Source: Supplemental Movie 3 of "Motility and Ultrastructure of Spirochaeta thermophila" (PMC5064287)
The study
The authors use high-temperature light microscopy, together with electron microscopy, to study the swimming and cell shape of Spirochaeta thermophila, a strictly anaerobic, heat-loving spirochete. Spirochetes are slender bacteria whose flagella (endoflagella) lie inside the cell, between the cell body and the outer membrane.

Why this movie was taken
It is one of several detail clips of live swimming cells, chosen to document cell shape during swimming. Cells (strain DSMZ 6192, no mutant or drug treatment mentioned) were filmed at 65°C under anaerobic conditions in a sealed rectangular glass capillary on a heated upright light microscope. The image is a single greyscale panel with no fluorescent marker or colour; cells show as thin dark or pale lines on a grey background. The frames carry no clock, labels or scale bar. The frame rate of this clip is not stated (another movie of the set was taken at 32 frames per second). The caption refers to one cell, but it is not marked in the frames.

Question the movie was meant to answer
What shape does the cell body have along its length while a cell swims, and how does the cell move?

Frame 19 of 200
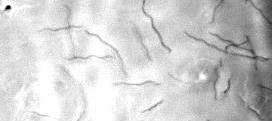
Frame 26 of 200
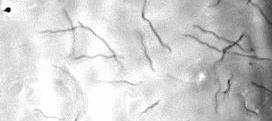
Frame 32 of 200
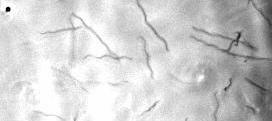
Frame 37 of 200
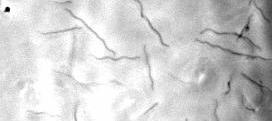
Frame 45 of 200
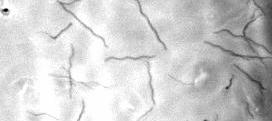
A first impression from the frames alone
A cell collapses into a dense zigzag and knob, then reopens through a hairpin into an arc: possible torque-driven buckling. Seen: a segment darkens and thickens (26-29), becomes a compact zigzag (32), shows dark knobs (35-37), a narrow two-limbed loop (40), then a single slim arc (45-46). The notes call this coiling or tilting; a more specific idea is that opposing torque from the two ends twists the flexible cylinder until it buckles into a self-wound loop and relaxes when the torque changes. Elastic filaments under torque are known to form such loops; its occurrence here is inference. Overlap of two cells or tilting through depth remains possible.

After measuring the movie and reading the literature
Crossing cells mimic one cell coiling up
In one event, a bacterium that seemed to wind into a knot and spring open is better read as two cells, one sliding over a bent neighbour, though a brief true loop inside the tangle cannot be ruled out.

What could not be shown comes first. The strands inside the dark node at frames 32-36 cannot be followed, and no flagellar rotation, torque or depth can be read. The two limbs of the 'hairpin' are separate at every threshold in only 1 of 10 frames tested (frame 42), and are joined at every threshold in frame 43. The same test splits up the single-cell loop in Movie 5, so it is weak evidence on its own.

The case for two cells rests on what comes in and goes out, in 1 event. Movie 3 is a crop of Movie 1, which gives a wider view. Cell X is bent like an inverted V; cell L lies below and to the left. They are separate objects in 12 of 12 frames from 12 to 23 and join at frame 24. L's rear edge then moves up along X at 2.8 px per frame (r=0.95), and the thick dark segment is where both lie together. By eye, four tips leave the node at frame 33 and L's front end projects beyond it in frames 35-37. At frame 42 the grey level between limbs returns to background. At frames 45-46 a short separate strand lies beyond the arc, clear by eye but detected only at lower thresholds. Darkness in the upper window doubles and then falls to an intermediate level, although X itself also moves into that window.

The knobs are less certain. I infer that X's bent end tilts along the line of sight. Later X alone shows similar spots, hooks and arcs, with peaks above 120 in 4 of 41 frames. Darker peaks go with shorter projected length (-0.40, circular-shift p=0.049). But total darkness drops as the end shortens (+0.77), which simple tilt does not predict; defocus might explain it and was not tested.

True loops remain possible in this organism. In Movie 5 one cell appears to form a knob, loop and hairpin and reopen, and the paper already reports 180° bends and knot-like shapes. Flexing from both ends turning in the same sense is described for Borrelia, and twisting of the body by same-sense rotation in a review.

All movies are crops of one recording, so nothing here is replicated. The torque-buckling reading of this event is not supported. If X did loop briefly, it would be another case of reported behaviour. I score it low.

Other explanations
1. One cell forms the whole sequence by torque-driven buckling (about 5%). For: limbs are joined at every threshold in frame 43, and Movie 5 shows a loop in one cell by eye. Against: two objects before contact and a gap at frame 42. Torque and rotation direction cannot be measured here.
2. Two cells overlap and X also makes a brief true loop at frames 32-36 (about 10%). For: a zigzag and knob whose strands cannot be followed; X's later spots do not conserve darkness. Against: X alone makes similar spots while hooking and straightening.
3. X tilts alone with no second cell (about 3%). Against: L is tracked in.
4. Compression, sharpening or duplicate frames. Against: shapes persist coherently and no duplicates occur.

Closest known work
Nearest: PMC5064287 (opened, the source): same strain and recording; reports 180° bending and knot-like shapes. It does not describe this event or test buckling. Nothing biological is left as new; only the correction that this event is probably two cells.
PMC5318424 (opened, passages): Borrelia flexes when both ends' flagella turn in the same sense; different species.
PMC7225975 (opened, passages): review; same-sense rotation twists the spirochete body, and Leptospira ends gyrate; different species.
Searches found no closer paper.

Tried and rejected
Leading-edge fit: lost the tip after frame 37. Whole-cluster darkness: other cells enter and leave. Tip position for a rotation rate: too noisy. Limb separation at all thresholds: held in only 1 of 10 frames, so it no longer carries the claim. Positive control on the Movie 5 loop: the count splits that cell and its neighbours into several pieces, so the separation test is not validated there. Contour-length conservation was not done, because strands in the node cannot be followed; depth imaging and viscosity tests need new experiments. Checks printed no match numbers; crop matching was repeated.

